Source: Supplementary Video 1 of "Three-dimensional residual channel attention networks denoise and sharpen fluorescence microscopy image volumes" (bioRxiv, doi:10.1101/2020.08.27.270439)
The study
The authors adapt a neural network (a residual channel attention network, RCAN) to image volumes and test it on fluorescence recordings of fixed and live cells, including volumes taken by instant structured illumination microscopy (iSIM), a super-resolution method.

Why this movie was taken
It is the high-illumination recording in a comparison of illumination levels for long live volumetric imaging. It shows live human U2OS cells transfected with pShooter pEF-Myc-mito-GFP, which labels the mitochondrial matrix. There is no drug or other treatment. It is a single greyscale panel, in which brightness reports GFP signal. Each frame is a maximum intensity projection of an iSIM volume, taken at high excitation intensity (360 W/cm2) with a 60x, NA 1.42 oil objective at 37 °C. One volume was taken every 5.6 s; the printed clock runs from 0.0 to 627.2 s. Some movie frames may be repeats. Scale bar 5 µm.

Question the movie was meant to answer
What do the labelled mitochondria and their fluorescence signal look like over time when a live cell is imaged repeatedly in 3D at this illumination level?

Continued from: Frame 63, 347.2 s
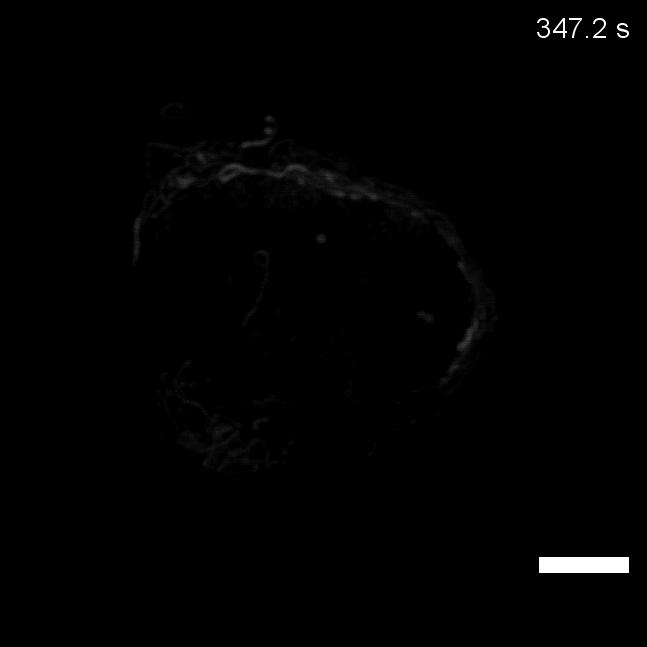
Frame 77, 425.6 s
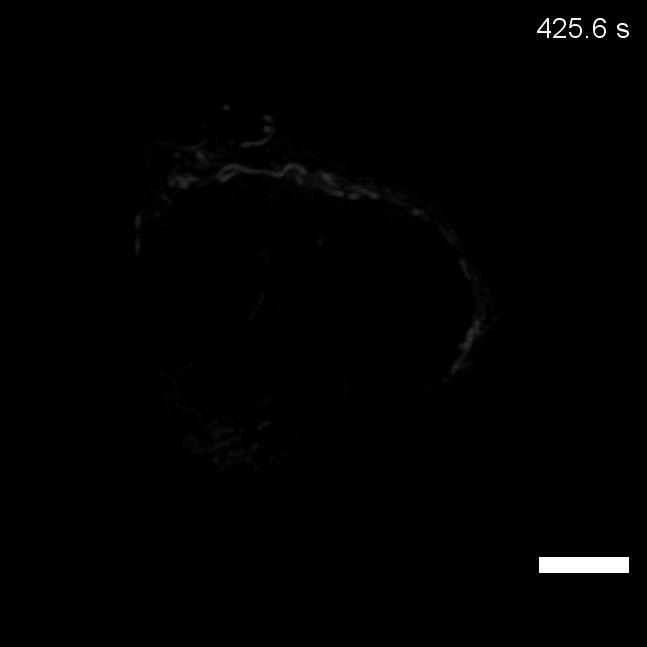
The mitochondria keep moving after seven minutes, but many can no longer be seen in full. The looped tubule inside the arc shrinks to a faint lower segment, the round oval loses about two thirds of its signal and the elongated oval disappears, whereas the arc's bright tubules and the beaded tubule lose only about a quarter. The inner mitochondria therefore still seem to be leaving the imaged depth as well as bleaching, and their disappearance says little about their condition. The smooth outlines of the traceable tubules still argue against general swelling.

Outside the arc, the faint hook opens into a wider curve reaching toward the beaded tubule around 400 s, then becomes hard to follow. Within the last 11 s a compact round body appears beyond that curve and brightens as it moves away from the arc. A fainter spot lay nearer the arc from about 403 s, so it may be a small mitochondrion moving out and into the imaged depth. A tubule curling up or turning end-on is also possible; light-induced rounding is unproven.

The arc's foot now shows two brighter stretches with a dim gap, and the smaller cluster looks patchy. Bleached links could explain both, so neither establishes fission. The beaded tubule's stem remains continuous with its lower bead, further weakening the fragmentation reading there.

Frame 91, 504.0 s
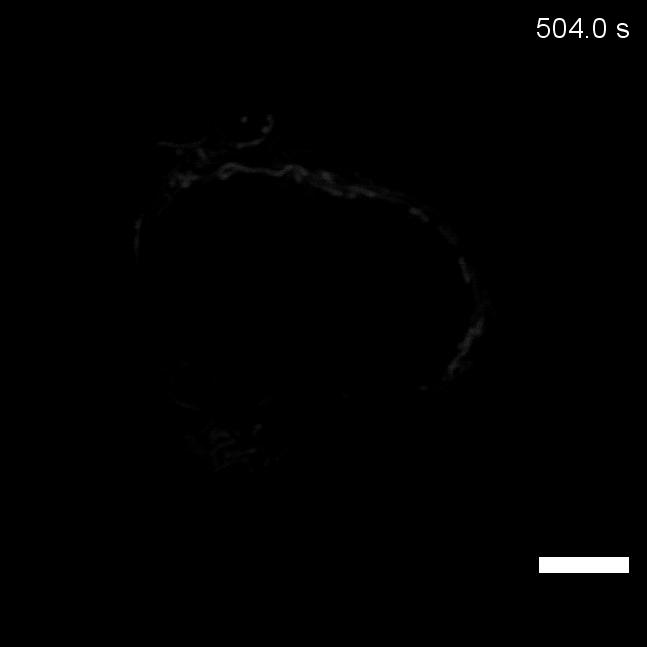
The surviving signal shows mitochondria still being moved after more than eight minutes, although most of the network is now hidden. The compact round body outside the arc first jumps about 0.85 µm away within 5.6 s. It then comes back by about 1.25 µm in a single interval (436.8-442.4 s), wavers, stays within a few tenths of a micrometre from about 459 s, and advances another 0.7 µm near the end, closing on the beaded tubule. It stays round throughout, which favours a small separate mitochondrion over a tubule turning end-on, though a faint stalk could be missed. Fast steps, a reversal and pauses would fit opposing motors or a shifting cytoskeleton.

The looped tubule inside the arc fades out by about 476 s and the round oval by the end, while the arc's brightest tubule loses only about a fifth. This again suggests that the inner mitochondria have left the imaged depth as well as bleaching; it does not show lost organelles. A curved link joins the two beads of the beaded tubule, and the foot's dim gap looks more continuous, weakening the case for fission at both. Gaps open along the arc's far flank as its faint tubules vanish, so they are no better evidence of fragmentation. The arc's brightest tubules hold their course without swelling.

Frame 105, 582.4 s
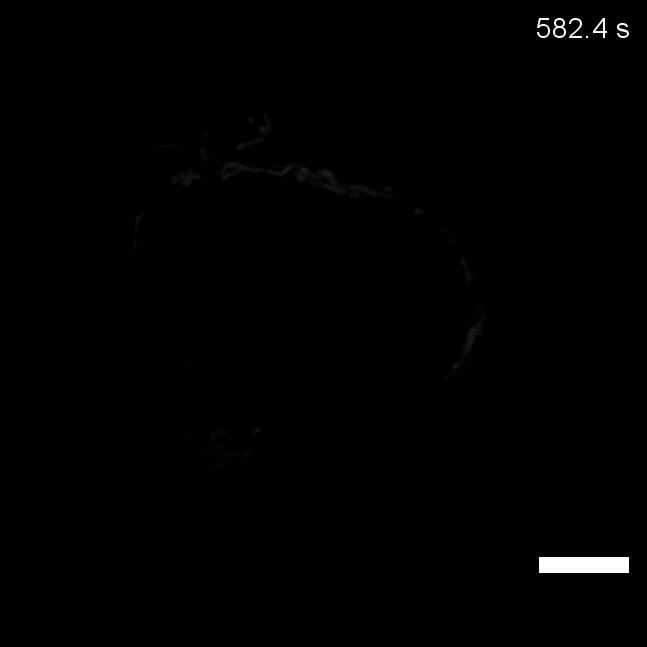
The mitochondria have nearly run out of usable matrix GFP, yet the traceable ones still flex and hold a tubular form after more than nine minutes. The brightest tubule of the arc keeps its smooth, continuous course while the narrow hairpin at its end opens and partly closes over successive volumes, finishing as a wider loop. Farther along the arc, a small arch stands out from its neighbours late in the interval; bending and bleaching of the surrounding signal could both contribute.

Outside the arc, the round body moves only about 0.4 µm nearer the beaded tubule, so its earlier rapid approach has not continued, and no contact is visible. The beaded tubule's stem tilts more steeply but stays joined to its lower bead.

On the far flank, one short stretch shrinks to a dot and others fade. This still fits bleaching better than fragmentation, but the weak signal could now conceal real fission or damage elsewhere. Survival of form can be judged only in these few tubules.

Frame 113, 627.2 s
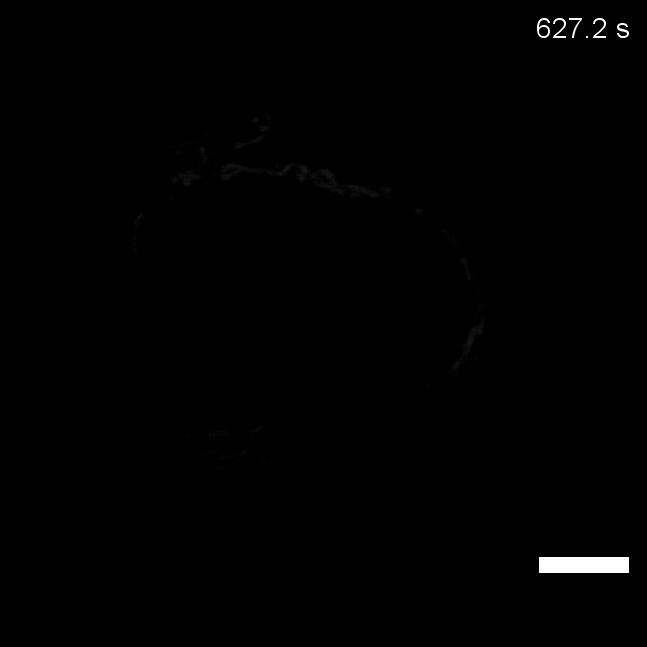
By 627 s the mitochondria show almost no usable matrix GFP signal, but the few traceable ones still look tubular and shift slightly. The arc's brightest tubule keeps its smooth course, hairpin and arch. Outside the arc, the round body hovers, moves to within about 0.45 µm of the beaded tubule's lower bead at 621.6 s, then backs off, ending roughly 0.25 µm nearer than before. The tubule's stem stays continuous, and no lasting contact or fusion is visible. In the smaller cluster, the brightest dot becomes a short rod in projection, probably by turning, while its neighbours fade to scraps.

The far flank's dots and short stretches dim nearly in place, which fits bleaching of a fixed path better than separation of fragments.

Over 627 s, signal has failed well before any clear general swelling or fragmentation. Photobleaching is the main limit, since even the arc's persistent tubules have dimmed throughout. The inner mitochondria probably vanished earlier partly because they left the imaged depth. Fission, milder stress or loss of function in the now-unseen mitochondria cannot be excluded.

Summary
The mitochondria of this U2OS cell form a branching, mostly tubular network, probably around an unlabelled nucleus, with several free ovals. In other cells, such networks are shaped by fusion, Drp1-driven fission and pulling along microtubules; none of these machineries is labelled here.

Matrix GFP faded from the first volumes. Mean displayed signal halved by about 33.6 s, the seventh volume, and by 72.8 s almost nothing saturated the display. Strands over the presumed nucleus had nearly vanished by 190.4 s, most of the network was barely traceable by 347.2 s, and only scraps remained at 627.2 s. The recording runs on to 1114.4 s, by when it is blank. From about 190 s, movement of the inner mitochondria out of the imaged depth added to their loss.

Mitochondria kept moving while visible. Tubules buckled and straightened within seconds, one folded into a hook (39.2-50.4 s), and a thin tip advanced and partly drew back (61.6-72.8 s). A round mitochondrion outside the arc met a tubule and was no longer distinct (145.6-151.2 s); that tubule later closed into a ring and reopened. The brighter tubules never clearly swelled or fragmented, and no fission or fusion was established.

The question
At 360 W/cm2, mitochondria look tubular and mobile at first, but their matrix GFP signal fails long before the recording ends. The movie answers the signal part clearly for the whole network: 0.0, 33.6, 72.8, 347.2 and 627.2 s show progressive loss, most simply explained by photobleaching. A pH change cannot be excluded, and late differences between mitochondria mix bleaching with depth. The paper's companion low-light recording of another cell (Video 2) shows no comparable dimming over the same period, which supports light dose as the cause, though it is a different cell.

It answers the form part only partly. Smooth, unswollen tubules through about 72.8 s, and the few still traceable at 347.2 and 627.2 s, argue against early, general damage. Later fission, stress or loss of function in unseen mitochondria would be missed.

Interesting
First, late uneven fading looks like a difference in mitochondrial state but is mostly depth. Between 319.2 and 324.8 s, the looped tubule, both inner ovals and a separate outer hook dim together by about a fifth or more, while the arc's brightest tubule loses less than a tenth. At 672.0 s the loop and ovals reappear as the arc abruptly drops, so they had not lost all their GFP. I am confident of a shared depth change; whether stage, focus or cell moved is unknown. Keeping whole volumes with a focus lock would separate depth from bleaching.

Second, the round mitochondrion touches or overlaps an arched tubule at 100.8-106.4 s, separates, then sits on its crown at 145.6 s and is gone at 151.2 s. Fusion is plausible, and fusion followed by fission is known in HeLa cells [PMC3359327]. Local signal falls by more than bleaching predicts, so confidence is only moderate. Photoactivatable matrix GFP with an outer-membrane marker would test content mixing.

Third, tubules bend reversibly while other parts stay nearly fixed, and a small round body steps by up to about 1.25 µm in 5.6 s (436.8-442.4 s). I am confident of the motion, less so of motor or cytoskeletal pulling. Imaging microtubules, actin and ER with acute motor or actin inhibition would separate these. The ring and beads seen at 190.4-347.2 s might reflect light stress, but the ring reopened and a link joins the beads; low-light controls with Drp1 and a ROS sensor would test this.

